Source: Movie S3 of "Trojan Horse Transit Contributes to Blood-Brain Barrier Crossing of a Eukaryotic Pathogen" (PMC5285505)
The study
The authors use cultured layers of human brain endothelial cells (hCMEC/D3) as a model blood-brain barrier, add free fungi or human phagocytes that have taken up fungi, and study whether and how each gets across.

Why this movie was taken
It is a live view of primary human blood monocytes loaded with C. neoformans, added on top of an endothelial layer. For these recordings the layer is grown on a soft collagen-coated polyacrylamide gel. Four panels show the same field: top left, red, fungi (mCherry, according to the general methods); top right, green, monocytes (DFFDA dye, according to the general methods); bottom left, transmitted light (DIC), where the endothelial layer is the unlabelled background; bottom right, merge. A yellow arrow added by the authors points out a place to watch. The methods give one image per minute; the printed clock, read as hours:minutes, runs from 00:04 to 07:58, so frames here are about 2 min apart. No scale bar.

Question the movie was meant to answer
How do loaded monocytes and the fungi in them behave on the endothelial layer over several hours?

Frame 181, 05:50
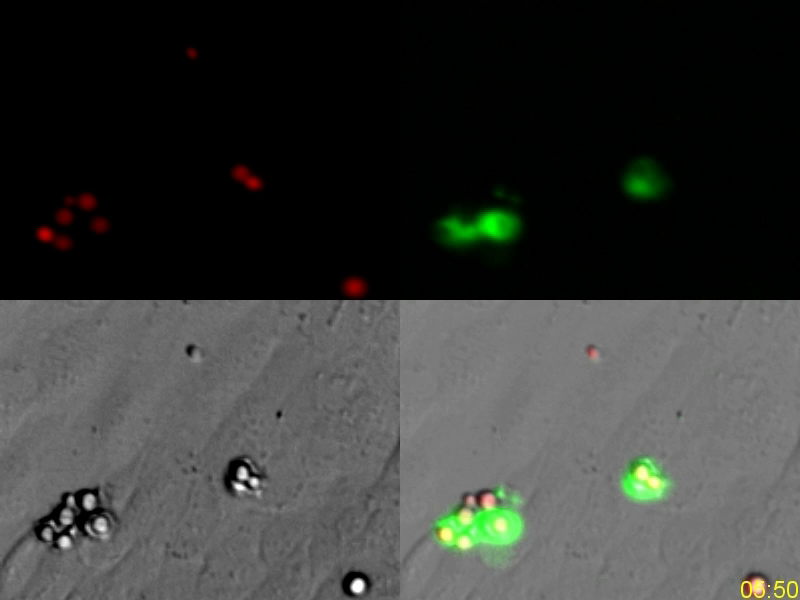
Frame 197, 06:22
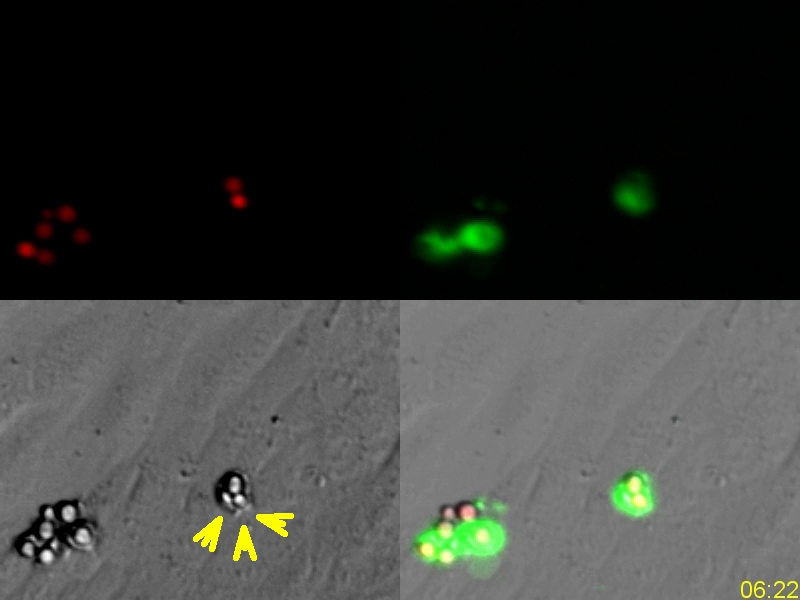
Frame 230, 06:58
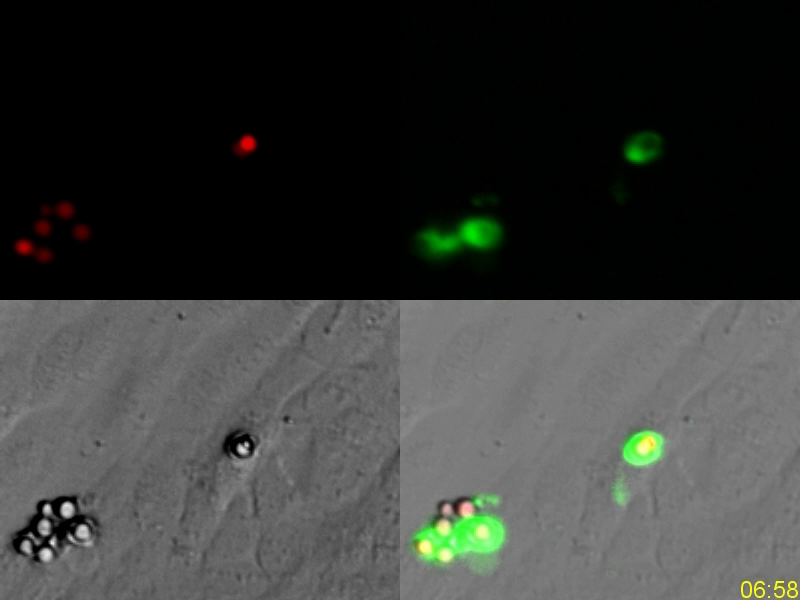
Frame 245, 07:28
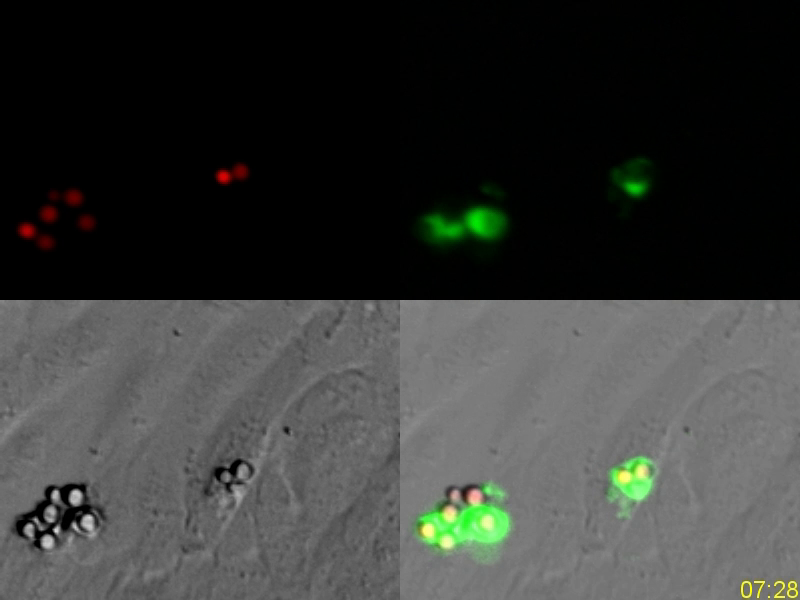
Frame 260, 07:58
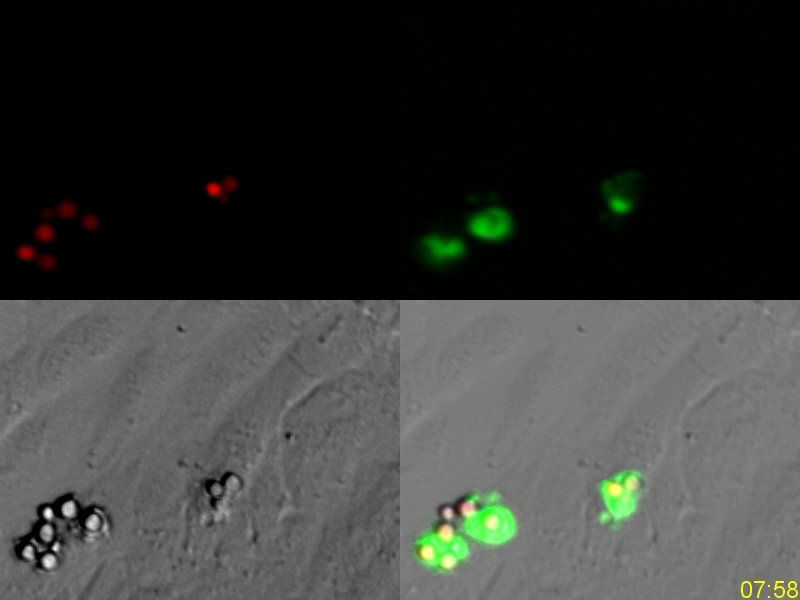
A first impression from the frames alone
Loaded monocyte loses its raised profile within about 6 min and stays low, with both fungi and its dye retained. Seen: the cell is compact with a dark DIC rim at 07:12. By 07:28 the rim is gone, the yeasts look grey and lie side by side, and DFFDA is a patch with thin arcs. This lasts to 07:58 while the clustered monocytes keep strong relief, so a global focus change is unlikely. My notes place the change at 07:14-07:20. Inference: entry into or under the endothelium with fungal cargo, after about 6 h of waiting on top. The long wait and sudden switch suggest a rate-limiting licensing step. Alternatives are firm spreading on top, or collapse of a dying monocyte, since a lysed cell also loses DIC relief and this dye can be retained by binding protein.

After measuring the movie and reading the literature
Fungus-loaded monocyte flattens late, as authors reported
After hours on a brain-endothelial layer, one monocyte carrying yeast loses much of its raised look within about ten minutes and keeps its yeast, which is the crossing event the authors themselves filmed and explained.

This movie has no depth information, no endothelial label and no viability dye, so it cannot show by itself that the monocyte went under the layer. What it does show is a change in one cell. Of three loaded monocytes followed in the field, only the arrowed one changes. Its dark rim area falls from 569 pixels at 07:12 to 354 at about 07:22 and stays low; on average it goes from 597 to 377 pixels, while the two clustered cells are flat. Both yeasts stay inside the green cell, and its dye falls by 7% against 6% in the cluster.

Three measurements temper this. With a softer threshold the drop is smaller, 785 to 615 pixels, and it has climbed back to 729 by the last frame. The yeasts keep dark rims to the end. The same track also falls by about 30% near frame 101, when a dark curved edge sweeps the field, so a fall alone proves little. Nor is the switch sudden: bright relief goes from 171 pixels at 06:22 to 77 just after 06:44 and 32 at 07:12, before the rim is lost, and the cell passes through a ring-shaped stage.

The authors' other crossing cell, in Movie S2, shows a stronger version: falls of 58% or 39% depending on threshold, with a neighbour never falling more than 13%. That makes two of two crossing cells examined, both selected by the authors. The blocked cell of Movie S7 has no lasting drop but fluctuates as much over short times, so it is a weak negative. The S4 lysis was compared by eye only.

The best reading is the late stage of transendothelial migration, perhaps unfinished. Spreading on top is not excluded. The licensing step is untested.

The paper already has the result. Fig 5C prints this cell at 02:32, 06:26, 06:50 and 07:30. The text describes the marked loss of refractility after crossing and the retention of fungi in the phagocyte, and lengthy association followed by rapid transit. T-cell studies use similar above-or-below scoring with a junction label.

What is left is small: the timing of the last step, and a faint green patch that stays put while the yeast-holding body moves about 57 pixels away and returns. It may be an anchored process or debris. The observation is confirmed, and it is the source paper's own.

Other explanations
1. Firm spreading on top, or incomplete transit, about 0.15. For: yeast rims remain and soft-threshold relief rebounds; no z data. Against: dye footprint hardly widens (2330 px at frame 237, about 2200-2430 after, including the faint patch); S2 shows a fuller version of the same course.
2. Death or lysis, about 0.04. For: patchy dye, small blebs. Against: no dye loss beyond the cluster, yeasts stay inside. The S4 lysing cell leaves a fading ghost and releases yeast, but it has little dye and was not measured, so it is a weak control.
3. Focus, bleaching or display artefact, about 0.01. Cluster and background stable. The fall at frame 101 is attributed to the passing dark edge, an inference from the stills.

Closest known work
PMC5285505 (opened): same cell, same event, same interpretation. Left as new: only the timing of the last drop (about 10 min) and a faint green patch.
PMC5730104 (opened in passages; same group's review): restates that loaded phagocytes were filmed crossing by transendothelial pores.
PMC8121105 (opened in passages): T cells on mouse brain endothelium scored above or below the layer in phase-contrast time-lapse with VE-cadherin-GFP; no fungus, but a junction label.
PMC3560242 (opened in passages): arrest, crawling, partial and full diapedesis of T cells on brain endothelium under flow.
PMC6011031 (not opened, search listing only): Brucella-infected monocytes crossing brain endothelium.

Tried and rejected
Focus, rescaling, bleaching, repeated frames: rejected. First tracking lost the target at frame 181 by including another yeast; redone in a check. First bright-relief value at 06:22 was inflated by arrow pixels; corrected in a check. S2 was first measured at threshold 30 only; remeasured at both thresholds. S7 as a clean negative: withdrawn, kept only as 'no lasting drop'. Licensing step: not testable with 2 cells. Paracellular route: a straight line beside the cell cannot be called a junction without a label. Movies S1, S5 and S6 not opened.

